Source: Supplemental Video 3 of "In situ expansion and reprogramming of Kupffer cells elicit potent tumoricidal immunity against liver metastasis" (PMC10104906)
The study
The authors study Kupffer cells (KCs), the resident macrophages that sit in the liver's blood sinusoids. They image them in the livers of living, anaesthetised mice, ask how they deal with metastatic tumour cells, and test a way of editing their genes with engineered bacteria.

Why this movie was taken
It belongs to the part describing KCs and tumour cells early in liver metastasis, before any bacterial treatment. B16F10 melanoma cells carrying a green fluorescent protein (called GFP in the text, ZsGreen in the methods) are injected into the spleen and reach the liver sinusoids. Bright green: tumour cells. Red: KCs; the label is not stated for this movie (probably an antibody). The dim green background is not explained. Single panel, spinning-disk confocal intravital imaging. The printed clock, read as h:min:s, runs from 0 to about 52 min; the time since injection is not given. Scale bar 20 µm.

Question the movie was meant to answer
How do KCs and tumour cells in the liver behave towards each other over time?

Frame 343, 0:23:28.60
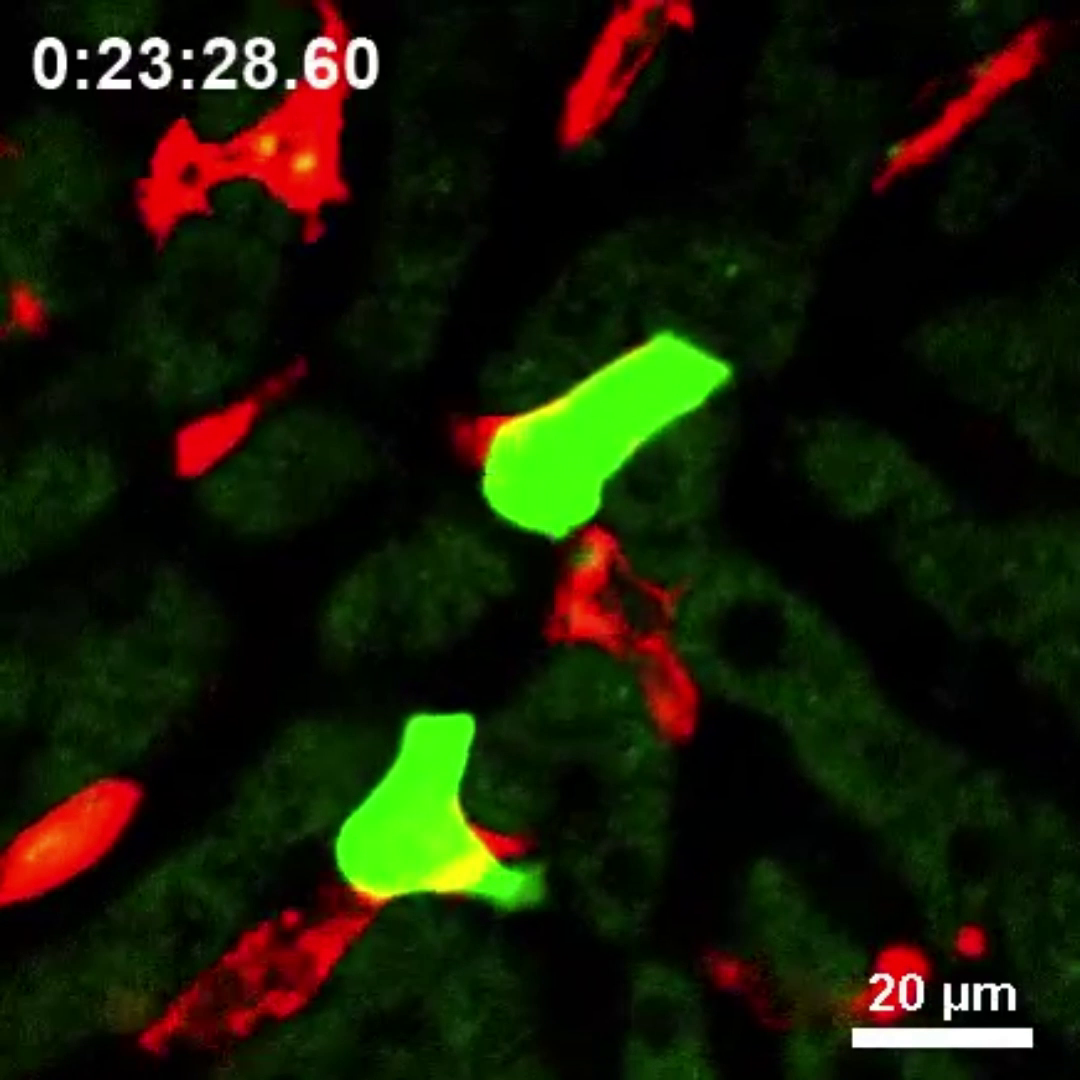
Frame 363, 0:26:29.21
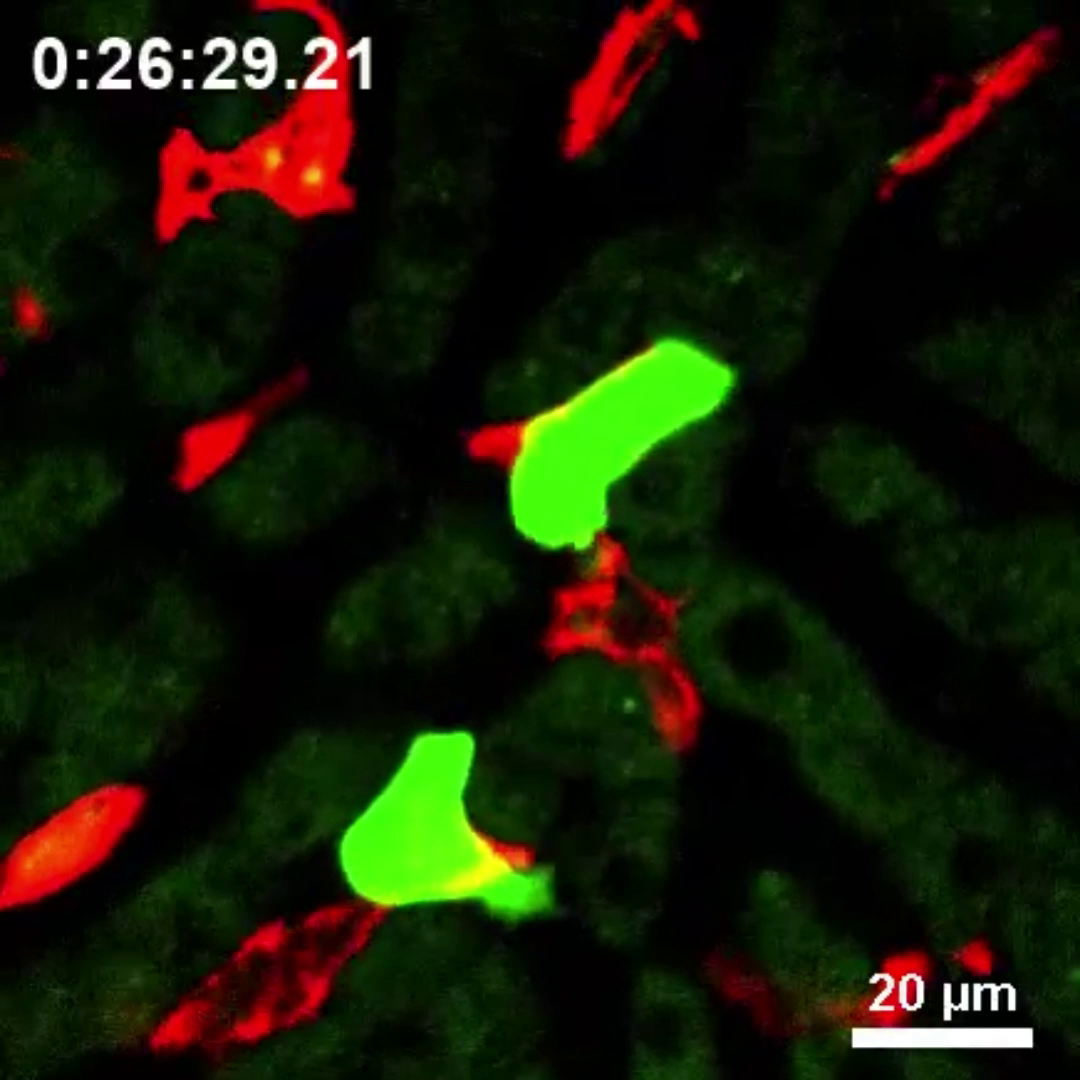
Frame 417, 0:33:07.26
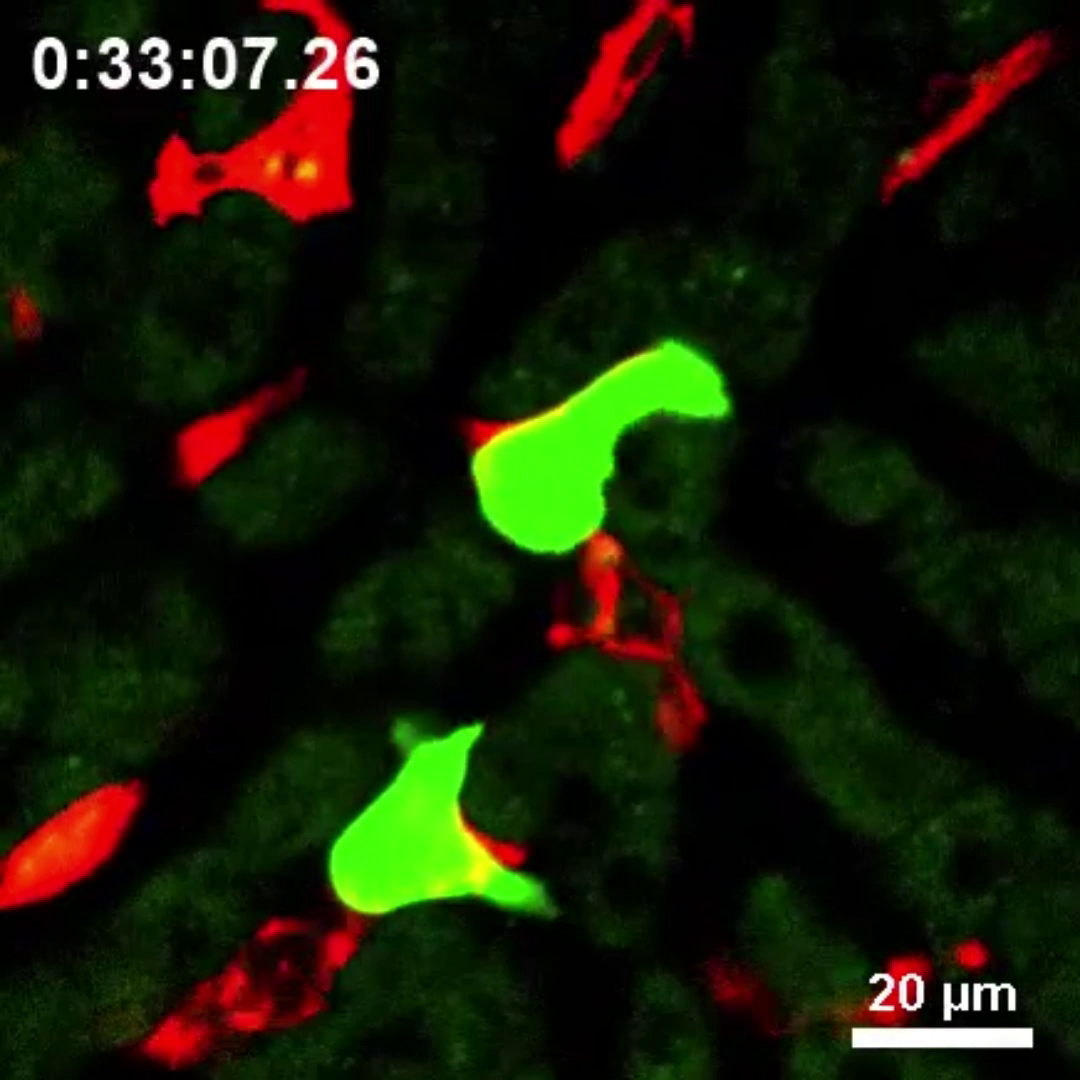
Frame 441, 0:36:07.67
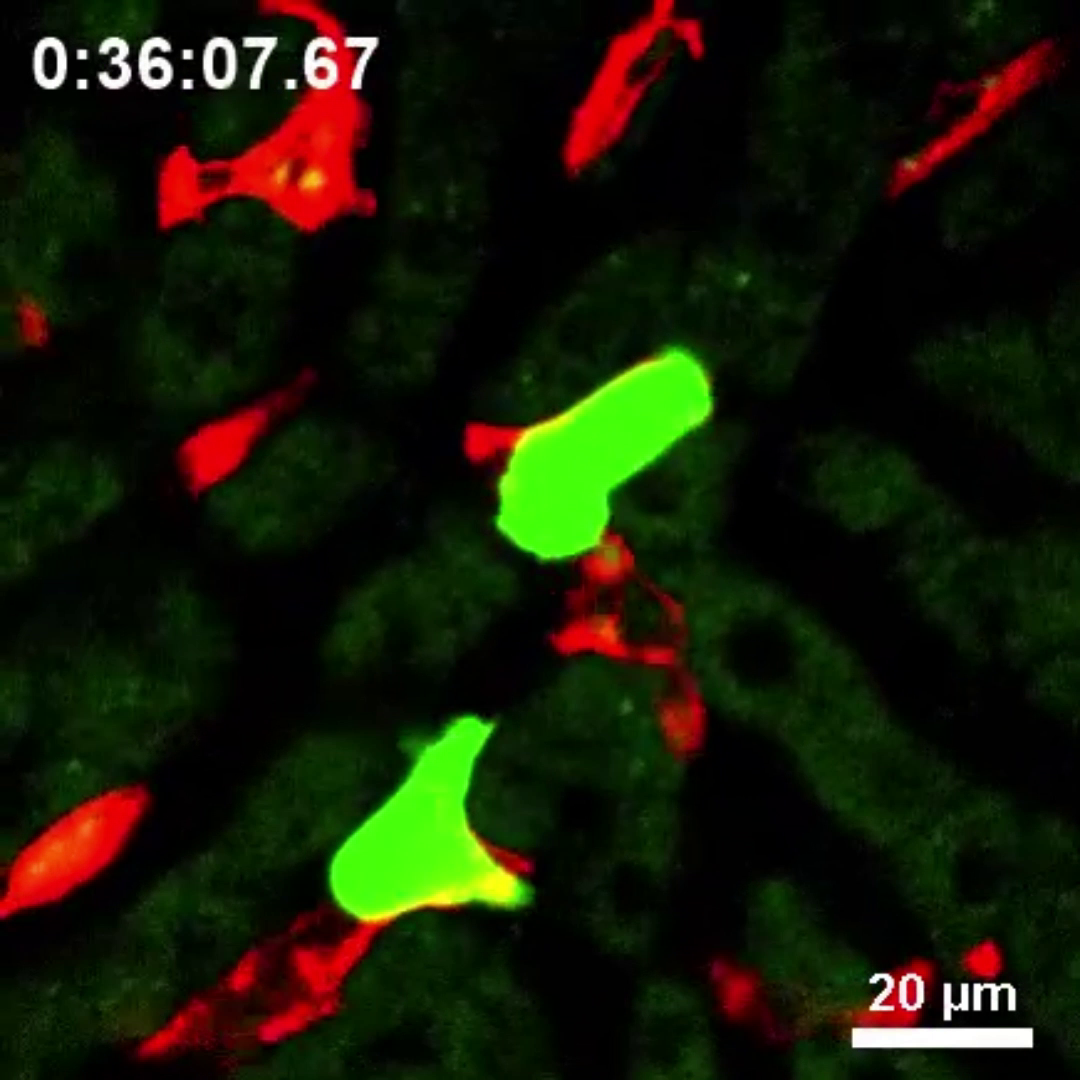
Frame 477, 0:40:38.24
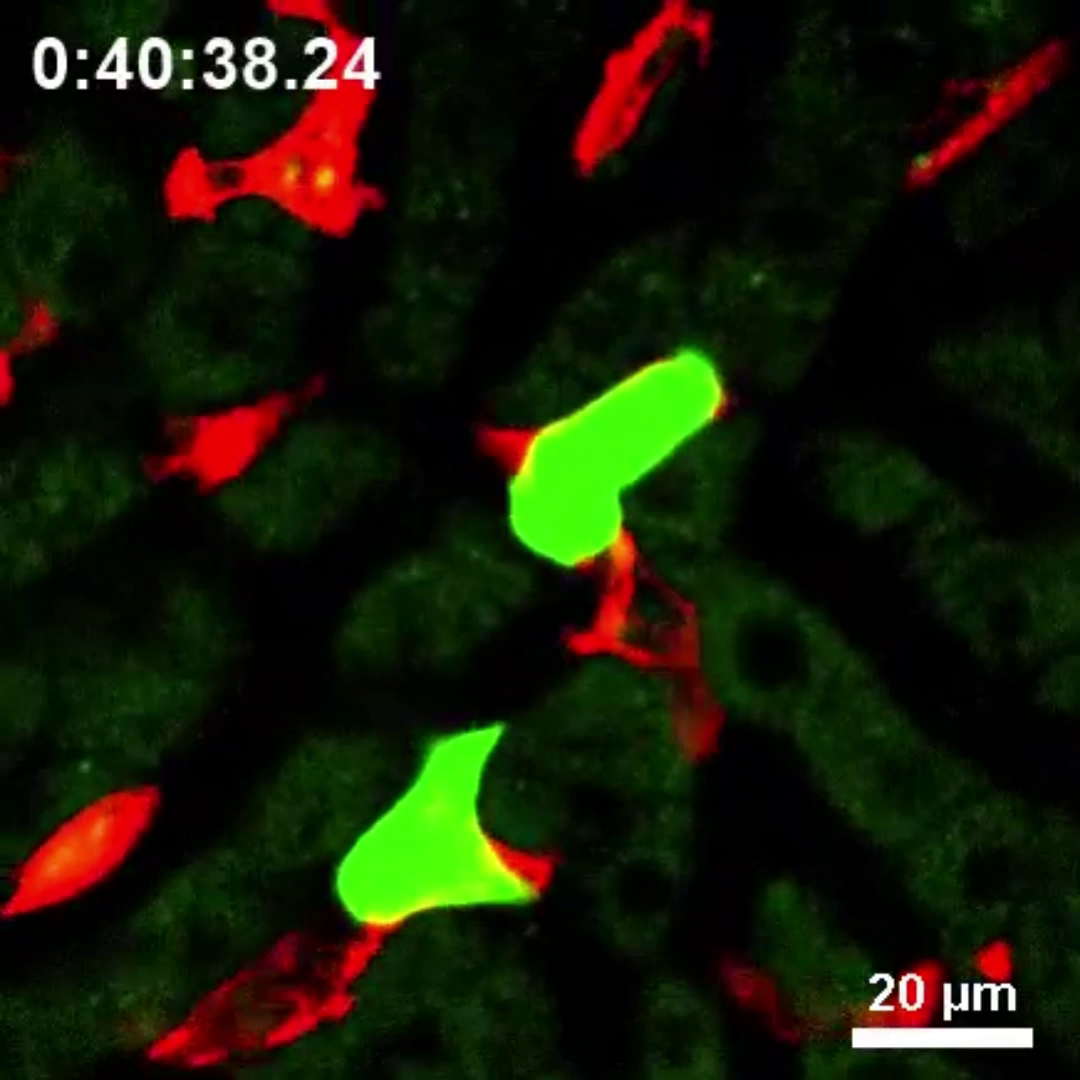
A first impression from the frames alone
Lasting contact with a Kupffer cell comes before the tumour cell pulls in its rear and shifts. Seen: the tumour cell's end touches this Kupffer cell only briefly until about 26 min, and almost continuously from 27:13. The far end unhooks and retracts at 33:07-34:37, and the body ends as an elbow pointing at the contact, with little change in visible area. Inference: a held contact could anchor the front of a confined cell or pull on it, letting cortical contraction bring the rear forward. The macrophage would then reposition its target instead of merely arresting it. Blood flow or spontaneous blebbing migration would give the same order, and this is one cell.

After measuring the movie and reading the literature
Tumour cell drifted before lasting Kupffer cell contact
In the one melanoma cell that could be measured, the far end was pulled in about six minutes after near-continuous contact with a liver macrophage began, but the cell's slow shift had probably started about 14 minutes before that contact, so the film gives no good reason to think the contact started the move.

What cannot be tested here comes first: whether the Kupffer cell causes anything. That needs depletion or cutting of the contact, a plasma label, volume imaging and many cells. This is one tumour cell, one contact onset and one lasting retraction, in one plane.

Five hours after injection, an elongated melanoma cell lies in a liver sinusoid with one Kupffer cell along its north-west flank and another just beyond its south-west end. The first reader proposed that lasting contact with the second comes before, and may cause, withdrawal of the far end and a shift of the cell.

The events are real. After drift correction the gap is closed at 14 of 35 time points before 26.4 min and 34 of 35 after. The far tip withdraws 1.9 um at 32.4-34.6 min and stays back, with visible area unchanged.

The order does not hold for the shift. Four of five position measures start before near-continuous contact; the cell's centre starts at about 12.5 min (interval 10-14.5) and has made nearly half its southward displacement by 27 min. A hooked tip with a bay in the same flank formed at 15-17 min and relaxed. The Kupffer cell's tip does not draw back as the rear comes in. During the main event the neighbouring hepatocyte fills the bay, which looks like constriction of a soft cell between hepatocytes; contraction is inferred.

Several measurements go against this reading. Brief touches came before both the shift and the first hook. The other tumour cell shares part of the southward drift, so some of the early shift may be tissue deformation. That cell, in constant contact, also draws a tip back, though it returns. At the strictest red threshold contact becomes unbroken only after the retraction. The southern Kupffer cell's section shrinks by 40%, which suggests focal drift or shape change. The link between contact and the next movement changes sign with threshold.

On balance, that the tumour cell moved on its own and arrived at a Kupffer cell already about 1 um away is likelier (about 60%) than that contact triggered the move. A holding role is not excluded: the one lasting tip retraction did follow near-continuous contact.

Supplemental Fig 9B shows this field with arrows at this contact and reads it as ripping by Kupffer cells; shift and retraction are not mentioned in what I read. Kupffer cells ripping the trailing edge of crawling iNKT cells and rear retraction of cancer cells are known. What is new is only the timing in one cell.

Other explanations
1. KC contact anchors the front and permits rear retraction (first reader): about 12%. For: 1 of 1 lasting tip retraction follows near-continuous contact by 5-6 min. Against: shift onset earlier; hook before lasting contact; cell B in contact without lasting retraction. Not excluded.
2. KC pulls the cell: about 3%. Its tip does not draw back.
3. Flow, pressure or hepatocytes squeezing the cell, including slow tissue deformation: about 18%. For: mostly one-way drift, hepatocyte bulging into the bay, cell B's shared y drift. No plasma label, so untested.
4. Focal drift creates the apparent contact: alone about 7%. For: southern KC section falls from 183 to 109 um2; 2 of 6 other KC windows shrink by about 19% and 30%; one interval is 38 s, with the largest frame change next. Against: the other 4 windows do not shrink (1 grows about 45%, possibly by cells drifting in), tumour area is constant, hepatocyte correlation stays at least 0.94.
5. The NW-flank KC drives the move: not ranked. In contact at 70 of 70 time points (no bleed-through control), strand bared at 27:13-27:59; its pushing the rear is unlikely, as red at the NE tip becomes clear only at about 40 min.

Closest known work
Nearest opened: the source, PMC10104906: same cell and contact, read as arrest and ripping. Left as new: only the measured timing of shift and tip retraction in 1 cell. PMC5585239 (opened): KCs rip the trailing edge of crawling antibody-coated iNKT cells in sinusoids; same setting, but antibody-driven and gripped at the rear. PMC2410265 (opened): KC protrusions contact and surround colon carcinoma cells at 1 h in rat liver sections; no dynamics. PMC2364062 (opened): intravital arrest and flattening of C26 cells in liver; KC contact not described in passages read. PMC6863396 (opened): RhoA-driven rear retraction of cancer cells in 3D matrix, a mechanism described without macrophages in the passages read. PMC12533311 (opened): cites the source for nibbling; no such event in passages read. PMC13364714 (abstract only): bleb-based migration of confined melanoma cells. No paper found on a KC repositioning a tumour cell.

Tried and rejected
First gap measurement failed (window began below the KC tip and a dilation call filled the image), fixed in a check. KC tip at threshold 90 jumps at 36.1 and 38.4 min where the dim KC splits, so threshold 60 was used for tip position. Yellow overlap was not used as contact: bright-green pixels carry about 120 units of red. Contact-versus-next-step comparison changes sign with threshold; no link claimed. Hepatocyte nucleus tracking by darkest pixels is noisy; only the displacement visible at 33:07 is used. Cell B was first taken as a clean negative; it is not, since its tip also draws back and returns. Cell B was not locally registered.

